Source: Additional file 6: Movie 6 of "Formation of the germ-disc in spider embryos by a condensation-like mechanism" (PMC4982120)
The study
The author films living embryos of the common house spider Parasteatoda tepidariorum, stains cell outlines, and injects inhibitors of the cytoskeleton or of transcription, to ask how the germ-disc forms. The germ-disc is the dense disc of embryonic cells normally found in one hemisphere of the egg by stage 4; the remaining cells are extra-embryonic.

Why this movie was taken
It is part of the tests of what microtubules and cell division contribute. One embryo was injected at early stage 3 with the microtubule inhibitor colchicine (label "Colchicine"), used to block cell division. Single panel, live light imaging at room temperature; no fluorescent marker is mentioned. In untreated embryos the nuclei with their attached perinuclear cytoplasm can be followed this way, among large yolk globules. The white line is the author's annotation. No clock or scale bar is visible in the frames seen, and the frame interval is not stated.

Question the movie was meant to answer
How does an embryo injected with colchicine at this stage look and develop over time?

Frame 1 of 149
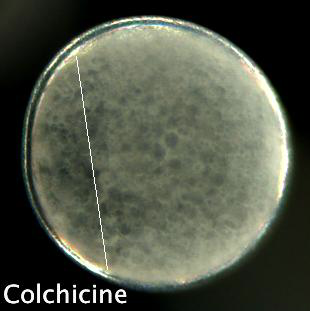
The egg is a yolk-packed sphere at early stage 3, after colchicine injection, and it has no recognisable germ-disc yet. A spider embryo at this stage is a thin layer of cells around a large yolk mass. Each nucleus lies in an island of clear cytoplasm, and microtubules probably help to hold and position both. Normally these cells divide, and by stage 4 many are packed into a dense disc in one hemisphere, leaving sparse, yolk-rich extra-embryonic cells elsewhere. Packing could come from cells dividing locally, from cells moving together, or from both.

Colchicine binds tubulin and stops microtubules assembling, so spindles cannot form and divisions should stall. The drug also removes interphase microtubules, so a failure to form the disc would not by itself implicate division.

For now, dark rounded yolk globules crowd much of the visible surface, separated by paler cytoplasm, and I cannot confidently pick out individual nuclei or cell borders. In an untreated embryo of the same study, filmed no more finely, the islands stand out at this stage as separate bright discs. Their absence here may mean that the cytoplasm around the nuclei has already spread without microtubules, although the lighting differs too. Yolk is already somewhat more exposed on the side near the author's line, whose meaning is not given. The outline is round and intact, with no obvious leakage of yolk.

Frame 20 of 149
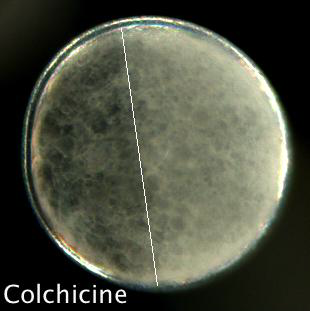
The embryo is rolling inside its envelope, and this brings a yolk-rich territory into view from one side until it covers about a third of the visible face. Globules in both the dark, coarse territory and the paler, finer-textured layer travel together the same way, as on one turning sphere, through roughly 16 degrees. That turn accounts for about three-quarters of the front's apparent advance, so most of it is not the pale layer withdrawing. The author's line follows the front, so it marks a boundary on the embryo that moves with the surface.

Two changes go beyond turning. The front gains some ground on the globules beneath it, because yolk nearer the limb lags behind. The contrast between the territories also nearly doubles, so yolk is probably becoming more exposed on one side as cytoplasm leaves it or gathers on the other.

In untreated embryos of this study, the extra-embryonic side darkens in a similar way as cells concentrate into the disc. The start of that polarity may therefore not need spindles, and actomyosin contraction could drive it. I cannot follow individual nuclei, so neither the division block nor cell movement is directly confirmed.

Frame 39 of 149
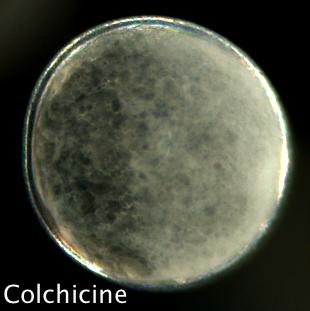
The embryo stops rolling soon after the start of this interval and then turns back the other way, carrying the boundary between yolk and pale layer with it. Around the pause, the yolk globules shift away from the front while the pale layer edges in the opposite direction. This brief parting cannot be rolling, and it is the best evidence so far that the two territories really separate. The yolk then covers nearly two-fifths of the face.

From about frame 26 the globules of both territories travel back together, by roughly 10 degrees, and the front retreats with them. The surface behaves as one rigid sphere over that stretch, so I see no sign of further condensation. The front also becomes lobed and blurs, as dark globules appear more distinctly within the pale layer. That layer is still broad, with no compact disc edge visible. The author's line is gone from frame 30.

The embryo turns freely, so a shift in the distribution of yolk and cytoplasm could probably tip it either way. Actomyosin contraction could have produced the brief parting without microtubules. Nuclei remain unresolved, so division arrest is still unconfirmed.

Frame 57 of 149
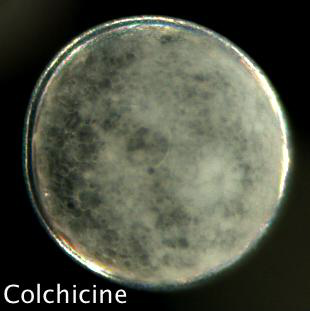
The embryo keeps turning inside its envelope, now much faster, and brings part of its far side into view. A small dark yolk globule and a larger dark patch on the pale side shift together toward the coarse yolk territory, whose own globules also move toward the limb. The turn peaks near frames 40 to 43 and then slows, totalling roughly 28 degrees. A faint curved mark stays put as they pass beneath it, so it is probably on the envelope, and the embryo surface is sliding under it. The yolk territory shrinks from over a third of the face to about a sixth mainly because it rolls out of view, so the pale layer need not be spreading back.

In an untreated embryo of the same study, the forming disc also turns to face upward during stages 3 and 4. A shift in the centre of mass as yolk collects on one side could explain both, though that is a guess.

The pale side travels faster than the yolk side, which pure turning would not give, so some gathering of the surface is probably added. A bright, globule-poor patch moves inward from the limb with the surface, so it is not merely lighting. Darker yolk patches flank it, and no compact disc is visible. No nuclei or divisions can be resolved.

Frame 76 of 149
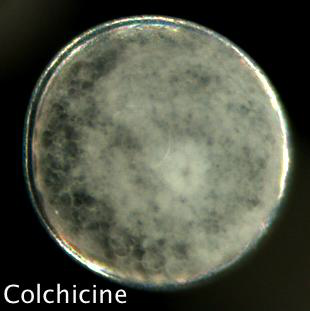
The embryo is still turning, by a further 12 degrees or so, and its surface is now clearly drawing together around a dense pale patch that comes to face us. The patch, which entered near the limb, has moved well inward. It is brighter and rounder, with a small dark spot at its centre. Surface features on its far side move more than twice as far as those on the yolk side, and those below it move up toward it. Rigid rolling cannot do that, so the pale layer is compacting.

In untreated embryos of this study, a round bright patch with a dark centre appears at late stage 3 and stage 4, in the middle of the forming disc. It matches the primary thickening, where a small cluster of cells ingresses and leaves an indentation [PMC5574703]. The patch here looks much like it, so this embryo has possibly marked a disc centre without microtubules. A chance clump of cytoplasm around trapped yolk is still possible.

The yolk patch ahead grows fainter and the small globule beside it blurs, as if cytoplasm covers them or they sink. Large globules remain exposed in a narrower crescent at the limb. Actomyosin contraction could concentrate cytoplasm without microtubules. There is no continuous disc edge, and no cells, nuclei or divisions are resolved.

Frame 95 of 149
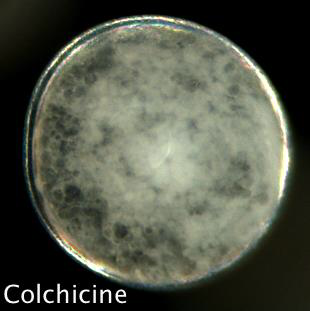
The embryo's pale layer goes on drawing together, and its bright patch grows into a broader pale area. Turning has slowed to about 6 degrees over the interval. Surface features across the face move closer to one another, typically by 6% in about 14 frames. Those on the far side and along the lower flank move furthest, toward the patch. The gap to the yolk patch ahead no longer shrinks, so the gathering now comes mainly from the other sides.

The bright patch loses its round edge and merges into the surrounding pale layer as its dark centre fades. If it was a primary thickening, it is losing its distinct form, because its cells spread or because cytoplasm gathers around it. Beyond it, diffuse specks give way to coarser dark yolk patches, and discrete globules sharpen along the inner edge of the yolk crescent. Clearing of the overlying cytoplasm or yolk rising could each expose them.

Contraction probably persists without microtubules, but it leaves gaps where yolk shows through instead of a smooth disc. The outline stays intact, so general collapse is not evident. No nuclei or divisions are resolved, so the movie still cannot separate a division block from loss of interphase microtubules.

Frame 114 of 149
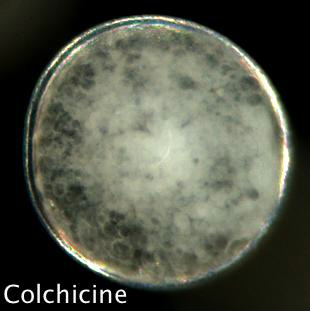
The embryo's pale cytoplasm is joining into a broader, more continuous central area, while yolk becomes more exposed around much of its margin. Small yolk patches near the centre fade, including one between the bright patch and the yolk crescent, which breaks up gradually. Meanwhile globules sharpen near the limb, even on the side opposite the crescent. Surface features on the far side and the lower flank keep moving toward the centre, while those beside the crescent stay almost still. The embryo has therefore nearly stopped turning, and the movement is the pale layer closing in, with distances across it shrinking by about 7%. Cytoplasm spreading over the central yolk, or that yolk sinking, would both fit the fading patches.

On the far limb, a smooth, globule-poor area brightens and a dark gap opens beside the envelope from about frame 105, so the surface there is retracting. A rounded, thin-rimmed body also becomes distinct at the nearby limb; it could be a bleb or a large yolk globule.

Actomyosin probably still contracts the surface. In cultured cells, microtubule loss itself raises contractility through RhoA [PMC2705188], so some of this pull could be an effect of the drug and not normal condensation. There is still no compact disc edge, and no nuclei or divisions are resolved.

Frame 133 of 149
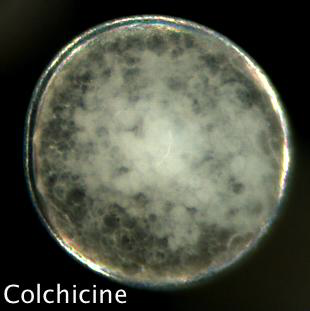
The pale material is gathering into coarser, more opaque lumps with sharper edges, leaving the yolk around it barer. By mid-interval a blunt pale lobe stands out between two exposed yolk areas, and it then mostly holds its shape. The central yolk patch fades further, while globules along the margin show clearer outlines. At the far limb, a rounded pale body and the small dark globule drift inward together, as a darker, thin-rimmed area widens behind them. The crescent side hardly moves meanwhile, so the pair is carried by the same inward gathering and not by the embryo turning.

The gathering keeps its earlier pace, about half a percent per frame. Contraction of the surface layer without microtubules could probably produce this, and so steady a pull fits living tissue. However, irregular lumps would also fit failing cells, with cytoplasm and yolk coalescing passively, so deterioration remains possible. The thin-rimmed body at the nearby limb stays put while the surface beside it shifts, which suggests a bleb or droplet held against the envelope. The broad, lobed mass still has no smooth disc edge, and nuclei and divisions remain unresolved.

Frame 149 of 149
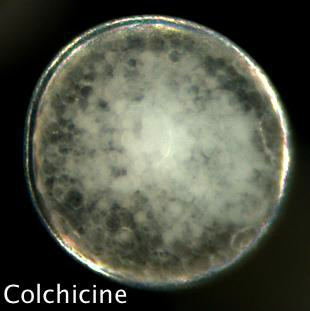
The pale cytoplasm is still pulling away from the far limb and merging into a smoother mass. The bare zone there widens further, and a thin bright rim, perhaps a cell or surface edge, becomes distinct along it. The rounded pale body drifts inward until it can no longer be told from its surroundings, and the dark globule that had travelled with it moves less and fades from view. The crescent side stays still, so this is local gathering and not turning. It slows in the last frames, to less than half its earlier rate.

On the opposite side, the blunt lobe softens and isolated globules sharpen along the ragged border. A smoother edge forms only at the far limb. A continuous, directional retraction fits actomyosin contraction somewhat better than passive decay, but failing cells remain possible.

By the end, a broad pale mass faces us with yolk exposed around most of its margin. That is the layout of a disc, but an incomplete and ragged one. In an untreated embryo of the same study, two nuclei halve their separation without dividing, so gathering of this kind need not depend on division. Because neither nuclei nor divisions are resolved here, this embryo cannot distinguish loss of division from loss of interphase microtubules.

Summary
An early spider embryo is a thin layer of cells, each with a nucleus in clear cytoplasm, around a large yolk mass. The germ-disc forms when many of these cells become densely packed on one side. Colchicine should stop spindles forming and also remove interphase microtubules, though neither effect can be checked here.

The embryo both turned and reorganised. From frame 1 to 20 it rolled by about 16 degrees, which carried a yolk-rich territory into view, while the contrast between yolk and pale layer nearly doubled. Rolling stopped near frame 23, when the two territories briefly parted, and then reversed. From frame 26 to 76 the embryo turned back by about 50 degrees, fastest near frames 40 to 43, and brought a bright patch with a dark centre to face us. From about frame 57, and probably from 39, the pale surface also drew together around this patch, and it kept doing so until near frame 141, after turning had almost stopped. The patch merged into a broad pale area by 114, which became lumpier and pulled away from the far limb. Actomyosin contraction probably drove the gathering; late deterioration may also contribute.

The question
The movie answers this partly. It shows fairly clearly how this one embryo looks: yolk and pale material separate (frames 1 to 30), then a pale layer gathers into a broad, opaque, irregular mass bordered by bare yolk (114 and 149). Condensation therefore starts and continues under colchicine, but no smooth, compact germ-disc appears by the end.

It does not show whether this mass is a delayed or abnormal disc, or damaged tissue. The islands of cytoplasm that are plain in untreated embryos of the study are not seen, and nuclei and divisions are unresolved throughout, so the division block is unconfirmed. There is no control in the panel, no time scale, and only one embryo. Division and interphase microtubules therefore cannot be separated.

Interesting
1. The yolk front advances and then retreats (frames 1 to 43), but mostly because the embryo rolls one way and then back. I am sure of the rolling, and fairly sure of a smaller real separation, seen most directly at frames 20 to 25. Labelled nuclei or membranes, in embryos held from turning, would show how much cells move.

2. A bright patch with a dark centre (about frames 64 to 85) resembles the primary thickening at the centre of an untreated disc, and the embryo turns to bring it into view, much as an untreated embryo turns its disc upward. I am moderately sure of the likeness and unsure of the identity. Staining for Pt-Ets4, which marks the primary thickening [PMC5574703], would test it. Embryos mounted in different orientations would test whether gravity drives the turn.

3. The pale surface keeps converging after turning has almost stopped (frames 95 to 141), with distances across it shrinking by about 7% every 16 frames, and it retracts from the far limb from about frame 105. I am sure of the convergence, but only moderately favour active contraction. Microtubule loss can itself raise contractility in cultured cells [PMC2705188], so the pull could be normal condensation or a drug effect. Adding actin or myosin inhibitors, laser cuts at the rim, a viability dye and drug washout would help.

